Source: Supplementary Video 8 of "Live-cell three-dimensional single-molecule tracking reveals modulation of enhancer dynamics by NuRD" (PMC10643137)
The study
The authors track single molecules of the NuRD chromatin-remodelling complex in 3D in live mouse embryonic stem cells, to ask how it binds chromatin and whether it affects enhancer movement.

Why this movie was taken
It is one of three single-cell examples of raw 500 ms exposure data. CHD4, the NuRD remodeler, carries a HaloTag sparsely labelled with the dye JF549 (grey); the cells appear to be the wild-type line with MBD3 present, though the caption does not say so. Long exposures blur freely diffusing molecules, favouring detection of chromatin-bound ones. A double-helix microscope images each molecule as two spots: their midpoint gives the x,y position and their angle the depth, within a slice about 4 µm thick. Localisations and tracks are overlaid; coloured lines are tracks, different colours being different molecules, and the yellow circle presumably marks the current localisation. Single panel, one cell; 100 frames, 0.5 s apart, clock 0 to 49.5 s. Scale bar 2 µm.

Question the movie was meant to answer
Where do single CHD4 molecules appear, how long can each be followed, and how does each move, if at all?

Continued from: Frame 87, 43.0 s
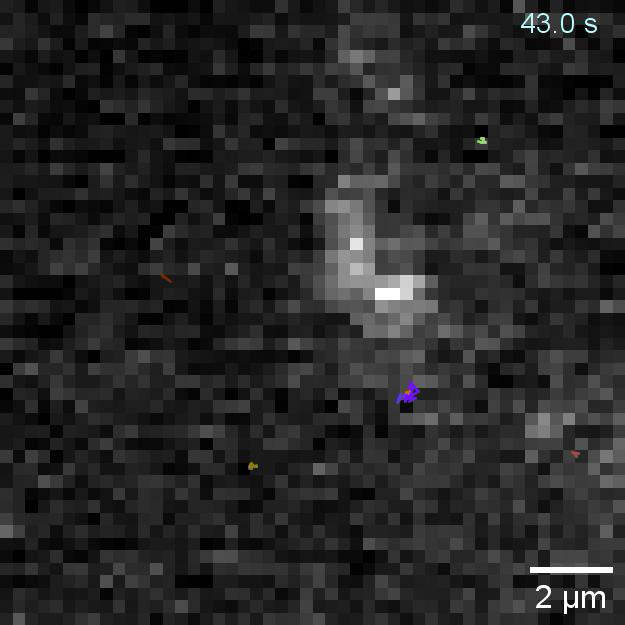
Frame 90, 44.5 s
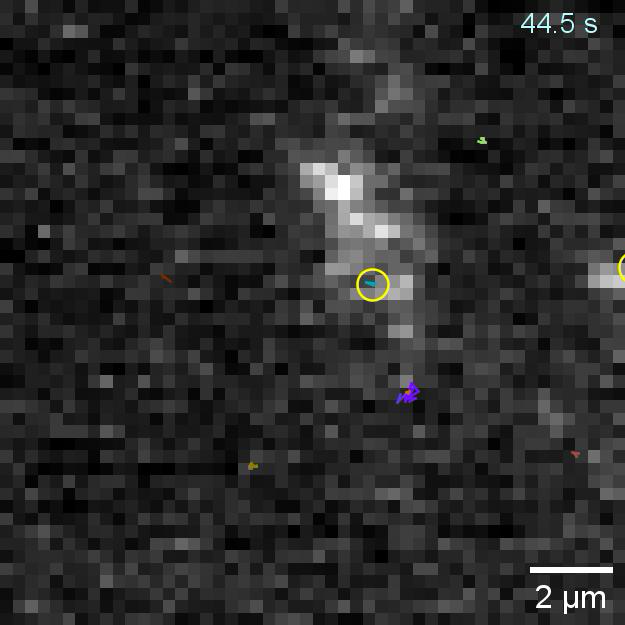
A CHD4 molecule is probably being held where the bright signal appeared at 43.0 s. It is circled from 43.5 to 44.5 s within about 0.2 µm, with no net direction. Caution is needed because its upper-left lobe is nearly lost at 44.5 s and light streams about 2.5 µm above it. That light changes shape each exposure, then sharpens at 44.5 s into two spots about 1.5 µm apart. At least one other CHD4 molecule probably lies there, moving and perhaps only now slowing, so the smear at 43.0 s may have mixed the two.

Near the top, the uncircled pair regains light and keeps its angle, extending that likely dwell to about 4.5 s. At the right edge, faint lobes still straddle the old track at a similar angle up to 44.0 s. One dimmed CHD4 bound for about 7 s fits, though rebinding remains possible.

Farther up the right edge, a compact signal holds from 43.5 to 44.5 s and is circled, suggesting another binding event, but its partner lobe would fall outside the field.

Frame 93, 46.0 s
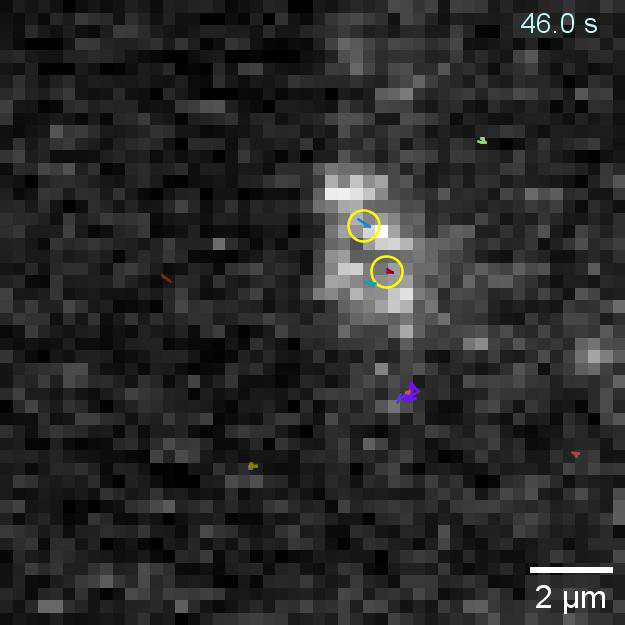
Two CHD4 molecules are probably bound side by side, roughly 1.8 µm apart. The upper one, which I suspected was slowing at 44.5 s, now shows paired lobes at a similar angle in every exposure. It is circled from 45.0 to 46.0 s within about 0.3 µm, a pause of about 1.5 s, so binding is plausible.

The lower track appears to stop as a new one begins about 0.5 µm away, but the first molecule's two lobes still straddle its old position at 46.0 s, after dimming at 45.5 s. The new circle lies midway between the upper molecule's lower lobe and the lower molecule's right lobe, so this "jump" is probably false pairing rather than chromatin motion.

The upper right-edge molecule dims at 45.5 s and is gone by 46.0 s, after about 2 s. A patch about 2 µm away at 46.0 s could be the same CHD4 after release, though bleaching and a new arrival fit equally. Near the top, the uncircled pair persists but dims, taking that likely dwell to about 6 s.

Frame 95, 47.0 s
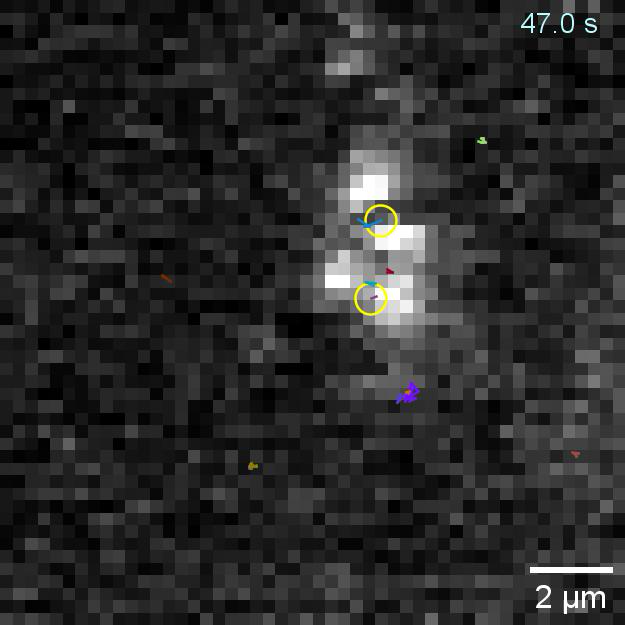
Two CHD4 molecules remain side by side, probably both on chromatin, and the lower one now gives the firmer case. Its two lobes sharpen and keep their places, extending its likely dwell since 43.0 s to about 4 s. The track between the pair ends after 46.0 s, and a new one begins at 46.5 s closer to the original site, supporting false pairing rather than a jump. One bound molecule has therefore been split into three tracks.

The upper molecule is starting to move. Its lobes keep their spacing, but their midpoint shifts by about 0.4 µm, mostly by 46.5 s, and the pair turns by about 15°; its circle follows only at 47.0 s. The turn suggests a small change in depth as well as sideways movement. Chromatin carrying bound CHD4 or a loosely held molecule could explain this, though overlapping light also distorts position and angle.

At the right edge, two patches at 46.5 s are gone as a pair by 47.0 s, probably a brief CHD4 pause. The uncircled pair near the top persists faintly, taking that likely dwell to about 7 s.

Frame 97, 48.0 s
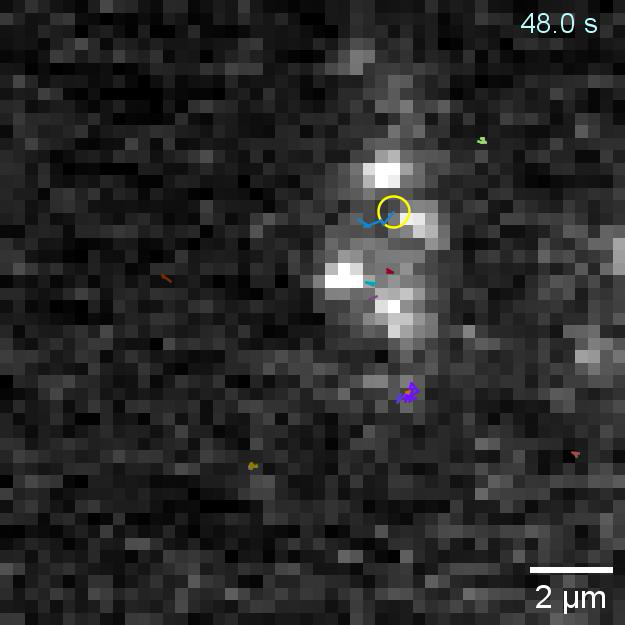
The upper of the two side-by-side CHD4 molecules is still probably held, but it is now the least confined seen so far. Its track has crept about 0.9 µm in one overall direction since 45.0 s, nearly all of it after 46.0 s, and between 47.5 and 48.0 s the circle steps about 0.4 µm. Both lobes move the same way between 47.0 and 48.0 s, ending at a similar angle, so the displacement is better supported than at 47.0 s. Free CHD4 would probably smear far more. An unusually mobile locus or a molecule loosely sampling chromatin could fit; overlapping light may still inflate the movement.

The lower molecule stays put, which argues against whole-cell or stage drift. It loses its circle at 48.0 s although both lobes remain bright, so this is another missed detection, and its likely dwell reaches about 5 s.

The faint pair near the top persists, though one lobe is now diffuse, taking that likely dwell to about 8 s. Patches at the right edge lie over 2 µm apart, too far for a convincing pair. The lower one sharpens where a spot stood at 46.0 and 46.5 s, so it may be CHD4 held there and only intermittently in focus; the upper one keeps shifting along the edge and is probably mobile.

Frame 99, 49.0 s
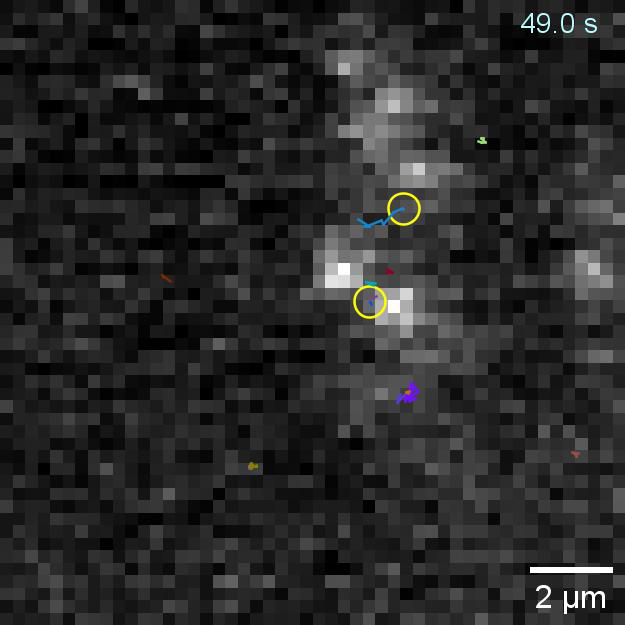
The upper of the side-by-side CHD4 molecules has probably ended its visible hold after about 3.5 s of tracking. Its paired lobes are clear at 48.5 s, when it moves only about 0.2 µm, but by 49.0 s both have collapsed. A dimmer spot lies above its circle without a clear partner, so that last localisation is weak evidence that it is still there. New diffuse light about 2 µm above could be this CHD4 released from chromatin, but bleaching plus another mobile molecule fits too.

The lower molecule outlasts it, keeping both lobes and extending its likely dwell to about 6 s. It is circled again from 48.5 s as a fourth track, so recorded track lengths understate its binding. The circle sits about 0.3 µm below the lobes' midpoint, much as it does at other sites, so this offset is not movement.

The uncircled pair near the top persists at a similar angle, for about 9 s in all, though diffuse light now overlaps it. A right-edge spot at 49.0 s, seen only once, cannot establish binding.

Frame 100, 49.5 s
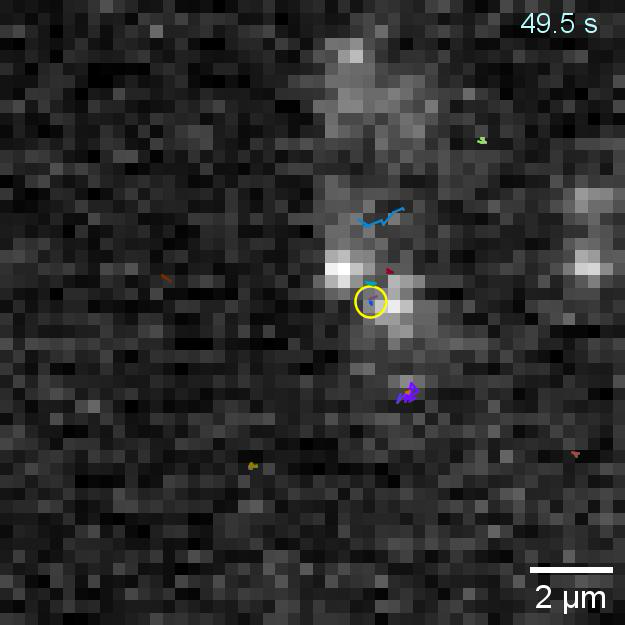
The lower of the side-by-side CHD4 molecules is still held, probably on chromatin, when the movie ends. Both its lobes keep their places and its circle barely shifts, so the likely dwell since 43.0 s is at least 6.5 s, a minimum because recording stops. The right lobe broadens, but one exposure cannot show release.

The upper molecule's signal has ended: its circle and the dim spot above it are gone, by bleaching or release. At the right edge, the spot from 49.0 s recurs within about 0.2 µm and gains a likely partner 1.7 µm away, suggesting a new, uncircled binding event. Near the top, one lobe of the long pair dissolves into diffuse light, so that hold, the second at this site, may be ending after about 9 s.

Overall, CHD4 in this cell shows apparent holds from about 1 to 15 s, mostly confined to a few tenths of a micron, with one creeping about 1 µm and one site lit twice. Bleaching, missed detections and the movie's end make most durations lower limits on binding.

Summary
CHD4, NuRD's nucleosome remodeler, alternates between moving through the nucleoplasm and pausing, probably on chromatin. Held molecules appear as paired lobes at a steady place and angle; broad, changing patches (such as at 4–6 s) are probably mobile or out-of-focus CHD4. The first molecule held for at least 3 s from the start, within about 0.2 µm. A second was lit from 20.5 to 21.5 s; its last circle, at 22.0 s, has no light beneath it. Activity was higher after about 22 s. Two molecules settled by 26.5 s and remained for about 12 s and 15 s, despite tracking gaps. A right-edge molecule held from 37.0 s, dimming after 40.5 s. Near the top, an uncircled pair was lit from 22.5 to 25.5 s and again from 40.0 s for about 9 s at the same place and depth. From about 44.5 s, two molecules lay side by side: the lower stayed put to the end, while the upper crept about 1 µm by 49.0 s. A faint central spot that never moves is probably background. Nuclear position, target genes and whether CHD4 was within intact NuRD are not shown.

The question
Partly answered. Localised CHD4 appears at roughly eight scattered sites, mostly toward the centre and right of the field; the nuclear edge is invisible. Recorded tracks last from about 1 s to several seconds, while lobes followed by eye suggest holds up to about 15 s. Most molecules jitter within 0.2–0.4 µm without net travel (0–3 s; 26–41 s); only one tracked molecule clearly creeps (46–48.5 s). Missed detections interrupt or split tracks (28.5, 34.5–35.5, 45–48.5 s), and bleaching, focus loss and the movie's ends truncate them. Durations therefore do not give residence times, and apparent jitter includes localisation error. One cell cannot establish typical behaviour or NuRD's effect on enhancers.

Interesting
1. The pair near the top returns after about 14 dark seconds within 0.1 µm of its earlier position and at nearly the same angle. The match in place is secure; its cause is not. A dye that went dark and recovered is the plainest explanation, but repeated binding at one locus also fits. In yeast, modelling suggests that remodelers reoccupy the same promoter region over minutes (PMC8352589). CHD4 carrying two dyes, or a tagged locus, could separate these.

2. The upper molecule creeps while its neighbour about 2 µm away and the pair near the top stay put, arguing against whole-cell drift. Its lobes also turn by about 15–20°, suggesting a change in depth. It may ride a mobile locus or sample nearby chromatin; bound yeast remodelers move more than histones (PMC8352589). A track in another cell of this series moves about 1 µm in 3.5 s, so it is not unique. Two-colour imaging of CHD4 with a tagged locus could test whether they move together.

3. Visible holds range from about 1 to 15 s, perhaps reflecting brief sampling and more stable engagement. Confidence is low, because bleaching and few molecules could create this spread. Varying dark intervals between exposures, with histone H2B as a bleaching control, would separate bleaching from release; an ATPase-dead CHD4 could test whether remodelling affects dwell.

